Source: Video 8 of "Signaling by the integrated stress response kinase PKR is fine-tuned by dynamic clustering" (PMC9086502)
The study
PKR is a cytosolic kinase that is activated by double-stranded RNA and phosphorylates eIF2α, one subunit of the three-part eIF2 complex. The authors use live imaging of human H4 neuroglioma cells to ask how PKR behaves in living cells when it is activated, and where it meets its substrate.

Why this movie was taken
It is a companion to a movie of tagged eIF2α. K3L is a small (88 amino acid) vaccinia virus protein that mimics the N-terminus of eIF2α but does not bind the other eIF2 subunits, so it serves as a small PKR pseudosubstrate. Cells stably express mRuby-PKR (red, left panel) and mNeon-K3L (green, right panel), shown side by side for the same field. They were transfected with 2 µg/ml poly I:C, a synthetic double-stranded RNA mimetic that activates PKR. Time-lapse confocal imaging, one image every 5 min for 90 min; the clock is printed in each panel. Scale bar 10 µm.

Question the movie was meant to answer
How are PKR and the small pseudosubstrate K3L distributed in the cell over time after poly I:C, and how do the two distributions compare in place and timing?

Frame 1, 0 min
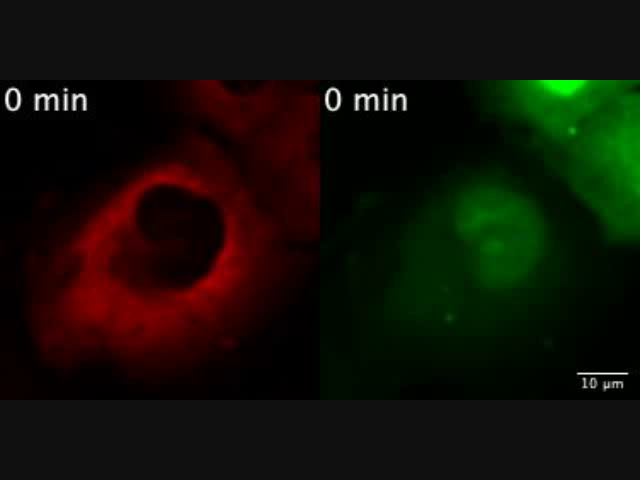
PKR waits in the cytosol as a largely inactive kinase until double-stranded RNA brings its molecules together, so that they dimerize and autophosphorylate. Active PKR then phosphorylates eIF2α, which curbs translation initiation. K3L imitates the part of eIF2α that PKR docks onto but cannot join the eIF2 complex, so it asks whether a small, freely diffusing PKR-binding protein goes wherever activated PKR goes.

At this point most PKR is still dispersed. mRuby-PKR fills the cytoplasm and is excluded from the notched nucleus, with a paler zone in the nuclear indentation that is probably organelle-rich, perhaps Golgi. mNeon-K3L occupies both compartments and is stronger in the nucleus; at roughly 37 kDa with its tag, it is probably small enough to leak through nuclear pores. Much of the K3L is therefore separated from PKR by the nuclear envelope.

The cytoplasm has a few small K3L puncta. The clearest lacks an obvious PKR partner, while a very faint one near the cell edge lies at about the position of a weak PKR spot, so early co-assembly is possible but unproven. The neighbouring cell carries more K3L and less PKR, a different inhibitor-to-kinase ratio that could alter its response.

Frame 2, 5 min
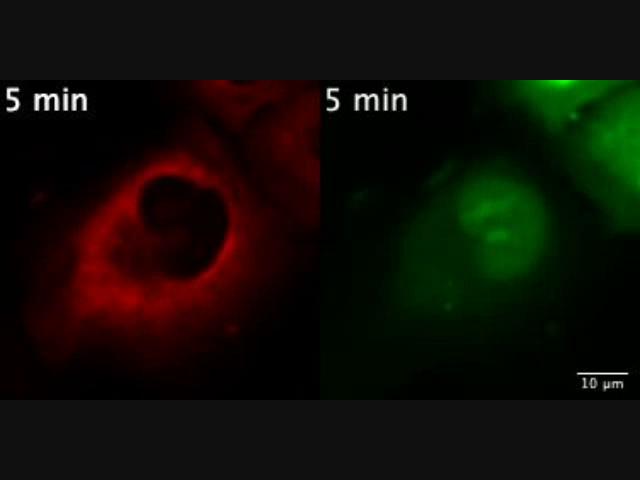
PKR has not visibly clustered in these 5 minutes. It still fills the cytoplasm diffusely and stays out of the nucleus, so any dsRNA sensing so far has not gathered a detectable share of the kinase. Poly I:C probably still has to escape its transfection complexes and reach the cytosol. PKR dimers could already be forming, since they would be too small to resolve here.

K3L also keeps its nuclear-rich distribution. Its brighter patches beside the nuclear indentation, perhaps nucleolar, look crisper, while PKR at the cell periphery looks dimmer; a slight focus change could explain both.

The faint PKR spot near the cell edge persists and moves with its K3L partner as the cell shifts, so the two signals belong to one structure. This could be an early co-assembly, but a vesicle or transfection particle fluorescing in both channels would look the same. The clearest cytoplasmic K3L punctum still lacks a discrete PKR focus.

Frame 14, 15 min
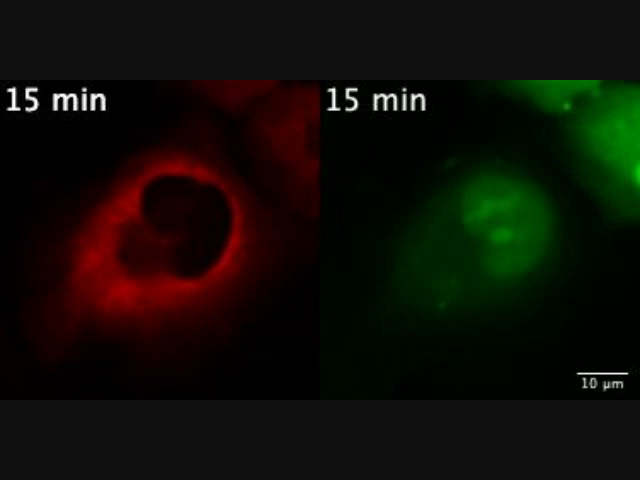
PKR still has not gathered into visible clusters by 15 min. It remains smooth through the cytoplasm and outside the nucleus, so either little dsRNA has reached the cytosol or activated PKR is still in complexes too small to resolve. The absence of clusters does not show that the kinase is inactive.

The PKR-poor zone in the nuclear indentation now has a sharper border, while the paired PKR/K3L spot near the cell edge faded by 10 min and is no longer detectable. Other faint peripheral structures dimmed too, so a focus shift is likelier than disassembly, and the spot now offers little support for early co-assembly.

K3L stays nuclear-rich, and its clearest cytoplasmic punctum persists without a PKR focus, suggesting that it does not depend on PKR clustering. In the neighbour, a bright K3L spot appears at the field edge, also without an evident PKR partner; it may have formed there or simply moved into view.

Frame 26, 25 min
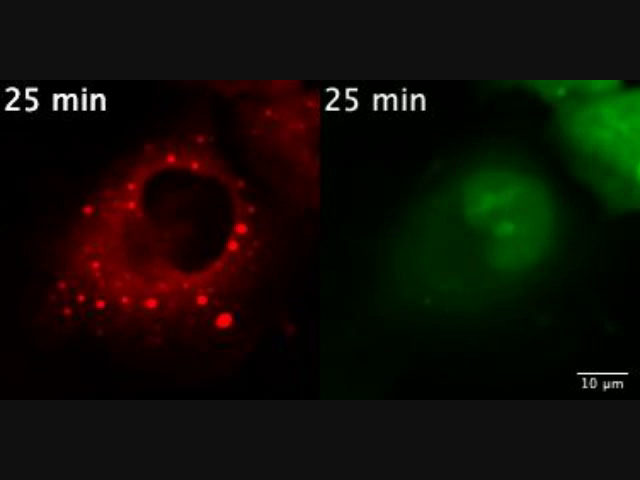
PKR has abruptly assembled into clusters. At 20 min it was still smooth through the cytoplasm, but by 25 min it forms many foci, from specks to one a few micrometres across, some close to the nucleus. The diffuse pool dims as they appear, which fits recruitment of existing kinase; five minutes is too short for new synthesis to explain this. Probably enough poly I:C has reached the cytosol to bind several PKR molecules per strand, and PKR self-association then adds more, giving a threshold-like onset. The size range could reflect uneven RNA delivery or fusion, which this interval cannot separate.

The neighbour also gains a few faint foci, and the nuclear edge stays in focus, so refocusing is an unlikely cause.

K3L does not visibly follow. It stays nuclear-rich, with at most a trace near the largest focus, and its faint cytoplasmic punctum lies near, but not clearly on, a PKR focus. K3L may bind PKR too briefly, or be too dilute here, to accumulate detectably.

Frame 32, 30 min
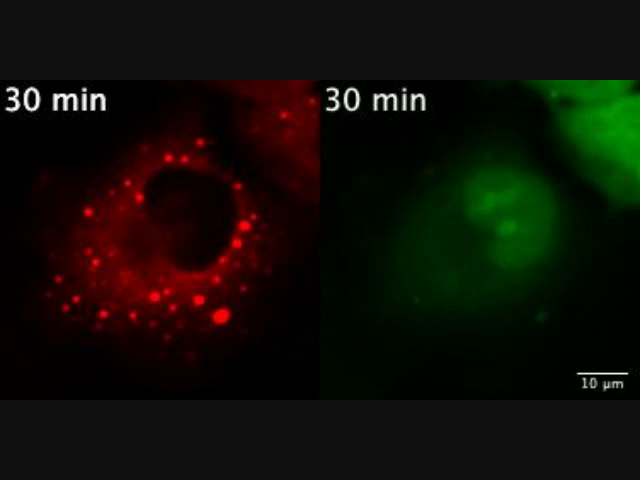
PKR keeps forming clusters, although the abrupt onset has passed. The established foci persist, and new small ones appear along the nuclear rim and in the peripheral cytoplasm, so bright foci rise from about 15 to about 21. The haze between them stays roughly level, which suggests that most of the visible transfer from the diffuse pool took place by 25 min and that the newer foci draw only a small further share. Poly I:C probably keeps nucleating assemblies while existing ones hold their kinase. Two foci on the nuclear rim close from nearly 5 µm to about 3 µm apart without merging, so the foci move, but this interval shows no clear fusion. In the neighbour, a PKR focus has become more distinct, consistent with a weaker or later response.

K3L now shows a small spot at the position of the largest PKR focus, where there was only a trace before. This could be the first detectable recruitment, lagging PKR by about 5 minutes, though bleed-through from that very bright focus remains possible. Most K3L stays diffuse and nuclear-rich, with no clear enrichment at the other foci. The older K3L punctum has moved without following a PKR focus, so it is probably unrelated.

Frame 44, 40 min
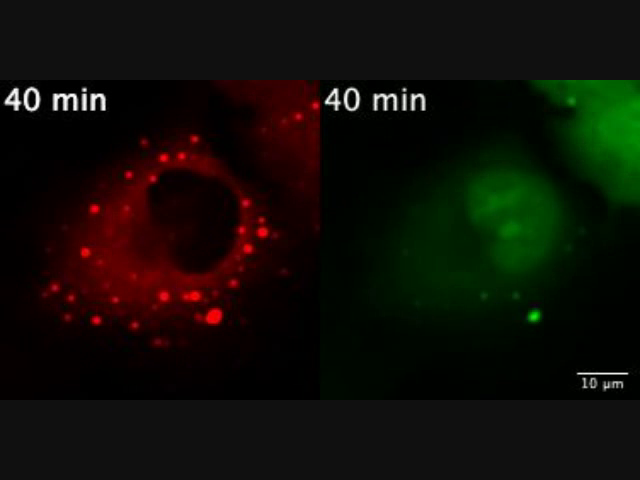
K3L is now joining PKR clusters, most clearly at the largest one. Its spot there brightens sharply by 35 min and more by 40 min, while the PKR focus barely changes size. Other PKR foci that look just as bright, near the top of the display range, still lack K3L, so bleed-through cannot readily explain the signal. At 40 min, faint K3L spots also match two PKR foci below the nucleus and, more tentatively, about a third of the bright foci overall. K3L therefore trails visible PKR clustering by about 5 to 15 minutes, depending on the focus. Probably the dense, activated kinase domains offer many docking sites, and K3L becomes detectable only where enough accumulate. Most K3L still stays diffuse and nuclear-rich.

PKR clustering is now in a slower phase: major foci persist, some small ones disappear, and two below the nucleus touch, perhaps starting to fuse. Coalescence or movement out of focus could explain the losses. The bright K3L spot at the neighbour's field edge is no longer in view; another, at the border with the neighbouring cells, has no PKR partner.

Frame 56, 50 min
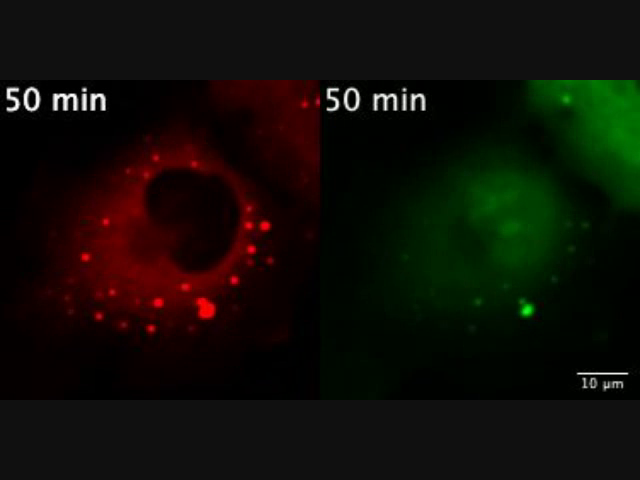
K3L recruitment has spread beyond the largest PKR cluster. By 50 min faint K3L spots match most of the bright PKR foci beside and below the nucleus, about 12 of 15, including some that had no clear partner at 30 min. This supports the idea that K3L accumulates gradually on existing assemblies, probably by docking onto their dense kinase domains.

The largest cluster is gaining a neighbour: a smaller focus reaches it by 45 min, and by 50 min the two form a bilobed body. K3L is present in both lobes but far weaker in the smaller one, so their contents have not mixed and this is docking so far. The touching pair I suggested might fuse instead separated by 45 min, and one of its members appears to be this partner.

Elsewhere, PKR foci above the nucleus and at the periphery become fewer or fainter, while diffuse PKR in the central cytoplasm brightens a little. Some foci may be releasing kinase, but focal drift and changing cell thickness could do the same. Nuclear K3L falls by about 14% from 40 min while cytoplasmic K3L holds level and PKR's nuclear border stays sharp. Uniform bleaching or focus alone fits this poorly; net movement of K3L out of the nucleus is possible but not shown.

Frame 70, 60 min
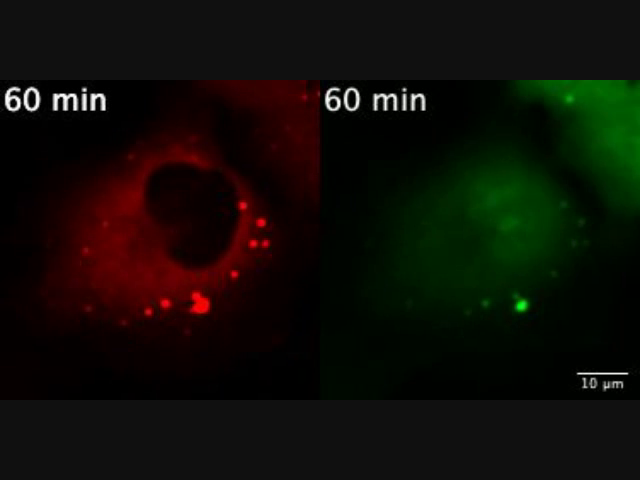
PKR clusters are becoming fewer while K3L stays with them. Beside the nucleus, two neighbouring foci at the rim give way to one by 55 min. It is brighter than the fainter of the two but not than the other, so fusion is one explanation and loss of one from the focal plane is another. By 60 min a smaller focus there has brightened and sits about 2.5 µm from another without merging. The large body keeps its lobed outline 10 min after its partners met, and K3L remains strong in the main body and weak in the lobe. Two fluid bodies that had truly fused should have mixed, so they are probably docked; a viscous, RNA-bridged, gel-like interior could also hold them apart. The focus lying between this body and the nucleus disappears, possibly absorbed or out of focus.

Every bright PKR focus in the main cell now has a K3L spot at its position, and the paired spots move together, so K3L recruitment looks general, but strongest at the largest cluster. Nuclear K3L keeps falling, to about a quarter below its 40 min level, while cytoplasmic K3L stays level.

PKR foci above the nucleus and on its far side fade sharply. Some may be dissolving, but the PKR-poor indentation has blurred too, so focal drift probably contributes. Diffuse PKR shows no further loss.

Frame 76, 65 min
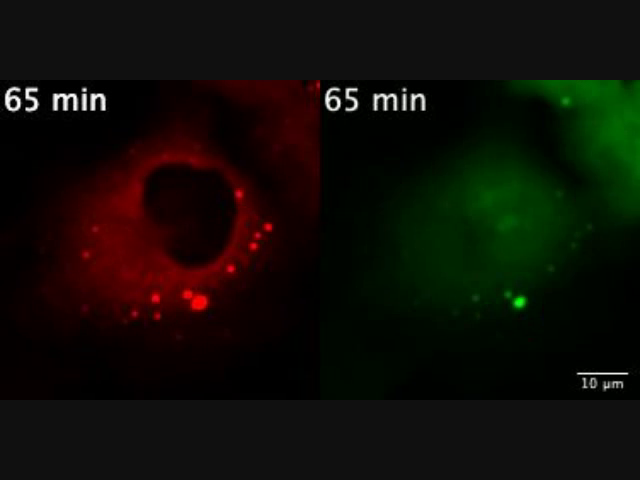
The PKR clusters are mostly moving and rearranging now, and contact between them does not always lead to fusion. The large lobed body beneath the nucleus resolves into a rounder main cluster and a smaller one beside it, with only a narrow gap. The lobe had therefore docked, or only appeared to touch, rather than fused. K3L shows two matching spots, strong in the main cluster and weak in the smaller one as it was while they touched, so each cluster keeps its own K3L as they separate. In other cells, dsRNA-induced PKR foci both fuse and divide [PMC9388085], so parting is within their known behaviour.

Beside the nucleus, the rim focus shifts roughly 2.5 µm along the envelope, and the group next to it reorganizes without clear merging. One member is now smaller, perhaps through exchange, dissolution or defocus. Below, a small PKR focus appears with a faint K3L partner; it may have formed, split off or drifted into focus.

Most K3L remains diffuse, and the large cluster still holds its brightest spot.

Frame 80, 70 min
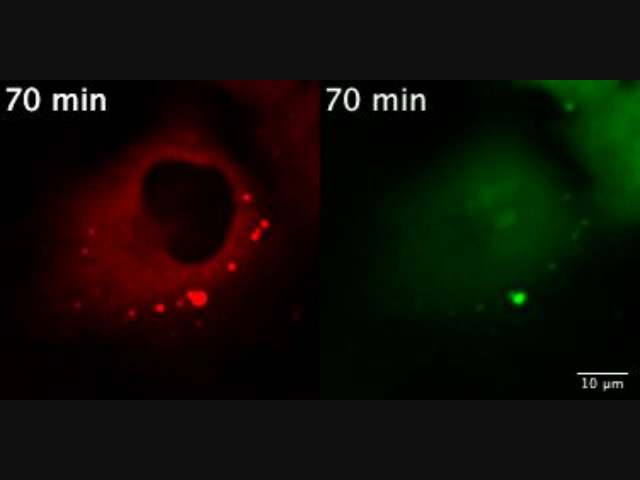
PKR clusters are docking again, and the same partners can evidently meet, part and meet once more. The smaller cluster that stood just apart from the largest one at 65 min is now pressed against it as a lobe, and K3L follows, its two spots running together into one bright spot with a shoulder. Beside the nucleus, two of the three grouped PKR foci close up into an elongated doublet. Both bodies keep their lobed outlines, so this is contact, perhaps early fusion, but not completed coalescence. Crosslinking by poly I:C could slow the mixing.

The focus at the nuclear rim has moved about 1 µm outward into the cytoplasm, so it was not firmly anchored to the envelope. Below the nucleus, one focus now lies between the positions of two earlier ones; fusion is possible, but so is one leaving the focal plane.

K3L does not recover in the nucleus: its level there stays low, its bright patches stand out no more than before, and the cytoplasm holds steady. A return to better focus is therefore not evident, and a net shift of K3L out of the nucleus stays possible.

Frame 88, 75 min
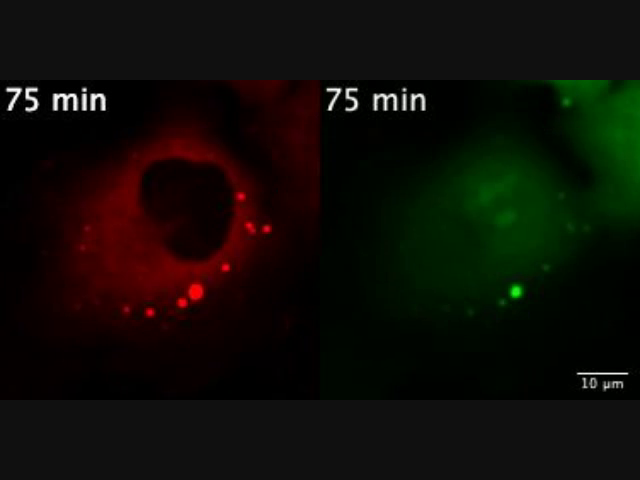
PKR's largest cluster has exchanged its lobed outline for a single round body, most probably because the lobe pressed against it at 70 min has undocked again. A bright PKR focus now lies just below and beside the cluster, where only a faint one stood before. K3L helps to identify it: the new companion carries several times more K3L than that faint focus did, and about as much as the smaller cluster carried when it stood apart at 65 min. The lobe therefore seems to have swung around the main body and come away with its own K3L. Fusion of the lobe, with a different focus arriving, is still possible but needs two events in 5 min. K3L keeps one compact, very bright spot in the main body.

Beside the nucleus, the PKR group reorients: an elongated doublet stays paired without rounding, while the outer focus stands apart from it. Contact there still has not become coalescence. The rim focus again sits close to the envelope, though part of its shift is shared by the whole cell.

Diffuse PKR and nuclear-rich K3L show no clear change, so rearrangement now outweighs further recruitment.

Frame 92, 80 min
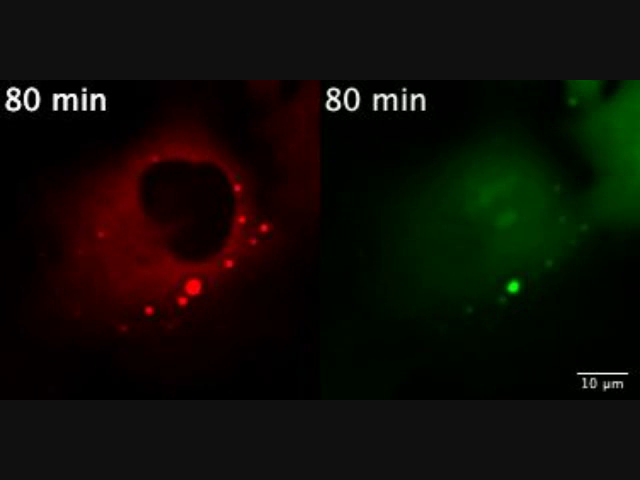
PKR clusters are still moving through the cytoplasm without fusing on contact. The elongated doublet beside the nucleus is gone, and two foci now lie almost 5 µm apart, one against the nuclear envelope and one farther out; most simply, its members separated. K3L shows a faint spot at each, so it probably travels with the PKR assemblies. The pair had therefore docked without mixing, as gel-like, RNA-bridged bodies might, though partners lying at different depths could also have looked joined.

The rim focus slides about 1.5 to 2 µm along the envelope while the nucleus barely moves, so this is movement within the cytoplasm. The largest cluster and its companion keep their spacing, and K3L remains brightest in the larger body.

On the far side of the nucleus, faint PKR foci change position or number, which movement or focus could explain. Diffuse PKR and nuclear-rich K3L look steady, so little net recruitment or dissolution is evident.

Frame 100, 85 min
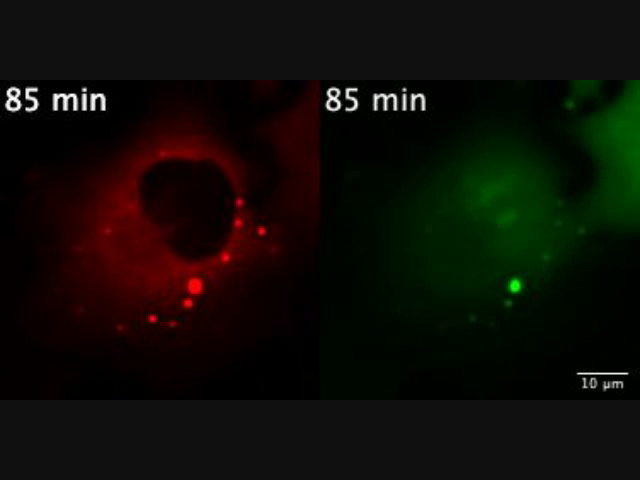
PKR clusters keep moving as separate bodies, and K3L moves with them. The focus highest on the nuclear rim slides about 3 µm along the envelope toward its neighbour without reaching it, while the nucleus hardly moves. Beside it, the gap between this cell and the neighbour, dark for both proteins, pushes further toward the nucleus and narrows the strip of cytoplasm there. The retreating cell border may be displacing that focus. The focus below them shifts about 1.5 µm inward to the envelope, and its K3L spot makes the same shift. Cytoplasmic flow or the cytoskeleton could also carry clusters locally, and this movie cannot identify the force.

The largest cluster stays round and distinct from its companion, whose K3L spot is now clearer. K3L may still be loading onto that smaller assembly, although better focus would look similar. Below, a faint PKR focus becomes distinct with only a trace of K3L. Near the outer focus, a small PKR focus disappears and a dimmer one appears about 4 to 5 µm away; movement, dissolution or defocus could explain this.

Diffuse PKR and nuclear-rich K3L remain steady, so assemblies persist without obvious net growth.

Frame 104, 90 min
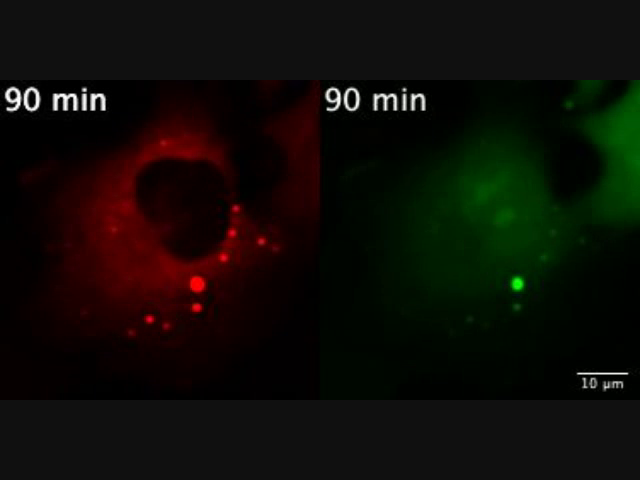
PKR assemblies persist to the end of the movie as separate, mobile bodies that still hold K3L. The largest cluster and its companion move about 1 µm farther apart, and both K3L spots make the same shift, so K3L probably rides with the PKR scaffold. The middle rim focus moves about 2.5 µm along the envelope toward the one below, and the outer focus shifts about 2 µm toward a small, nearly stationary PKR focus. Neither pair meets. The nucleus moves less than 1 µm, while the gap between this cell and the neighbour swells into a rounded space about 11 µm across that squeezes the cytoplasm beside the nucleus. That change of cell shape may push the rim foci along, with local transport or flow contributing.

Fainter PKR foci below the nucleus also reposition, with K3L barely detectable at them, as expected if small assemblies offer few docking sites.

Across the movie, PKR clustered abruptly between 20 and 25 min, and K3L accumulated on existing clusters over the following minutes. Co-localization fits pseudosubstrate docking, but direct binding is not shown. Most K3L stays diffuse and nuclear-rich, though less steeply than at the start, so recruitment is selective but partial, and the K3L spot at the border of the neighbouring cells still lacks a PKR partner.

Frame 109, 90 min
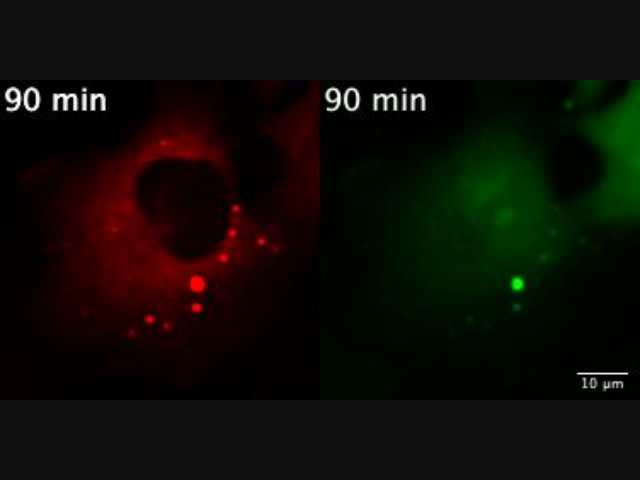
PKR and K3L show no new behaviour here, because the clock still reads 90 min and every PKR cluster sits exactly where it did, so this is the same time point held on screen. The slightly weaker K3L at the companion of the largest cluster and at the small foci comes from the repeated image, so it is not evidence that K3L is leaving them.

The end state therefore stands: PKR remains split between a diffuse cytoplasmic pool and separate clusters, with K3L concentrated most in the largest cluster and still mostly diffuse elsewhere. The stillness says nothing about how stable the assemblies are, or whether PKR and K3L molecules exchange with the cytosol. Photobleaching recovery would be needed to test that exchange, and a K3L mutant that cannot bind PKR would test whether docking causes the recruitment.

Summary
PKR is a cytosolic kinase that double-stranded RNA brings together and activates, while K3L imitates the substrate surface PKR docks onto. From 0 to 20 min PKR stayed diffuse in the cytoplasm and out of the nucleus, and K3L was diffuse and nuclear-rich. By 25 min PKR had assembled into many foci as its diffuse pool dimmed, most strongly around the nucleus, so existing kinase was probably recruited once enough poly I:C reached the cytosol. K3L lagged: a spot appeared at the largest PKR cluster by 30 min, brightened through 40 min, and had counterparts at most bright PKR foci by 50 min and at all of them by 60 min. Meanwhile PKR foci became fewer, from about 25 bright ones at 35 min to about 11 at 60 min, through some mixture of fusion, dissolution and loss from focus. Nuclear K3L fell by about 30% after 40 min while cytoplasmic K3L held level, so its nuclear enrichment declined; why is not shown. From 65 to 90 min the remaining clusters moved, docked and separated, each keeping its own K3L. At 90 min much PKR was diffuse again or still, and most K3L remained outside clusters.

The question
K3L enters the same cytoplasmic clusters as PKR, but later and only in part. PKR is clustered at 25 to 30 min while K3L shows at most a weak spot at the largest focus; K3L matches about 8 of 21 bright PKR foci at 40 min, 12 of 15 at 50 min and all 11 at 60 min, and still does at 80 and 90 min. The detectable lag is about 5 to 15 min at the earliest foci and longer at others, though dim early K3L could have been missed. Bleed-through is unlikely, because equally bright PKR foci lack K3L early and carry it later, and PKR clusters in the companion eIF2α movie show no matching signal. The movie answers place clearly for this cell, and timing partly. It does not show direct binding, PKR activity or generality, because it offers one well-resolved cell, no K3L binding mutant and no untransfected control.

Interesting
1. Diffuse PKR in the central cytoplasm is brighter from 45 min onward than at 30 min, while foci become fewer; around much of the nuclear rim it does not regain its starting level. Clusters may release kinase back to the cytosol. Confidence is low, since focus and changes in cell shape or thickness could contribute. Whole-cell z-stacks with total-intensity measurements, plus photobleaching recovery, would test it.

2. K3L is far brighter in the largest cluster than in its companions, which are readily seen with PKR. Its docked partner stays much dimmer in K3L through repeated contact, so the two do not mix; yet that partner holds more K3L than other foci of similar PKR brightness. Clusters may differ in density or lifetime of docking sites, or in how much of the focal volume they fill. The difference is clear, its cause uncertain. Unsaturated K3L/PKR ratios against cluster volume, with a nonbinding K3L mutant, would separate these.

3. The neighbour, with more K3L and less PKR, forms few, weak foci. A high inhibitor-to-kinase ratio might restrain clustering, but low PKR or poor RNA delivery could suffice. Confidence is low with one partly visible cell. Titrating K3L at fixed PKR, with labelled poly I:C, would test this.

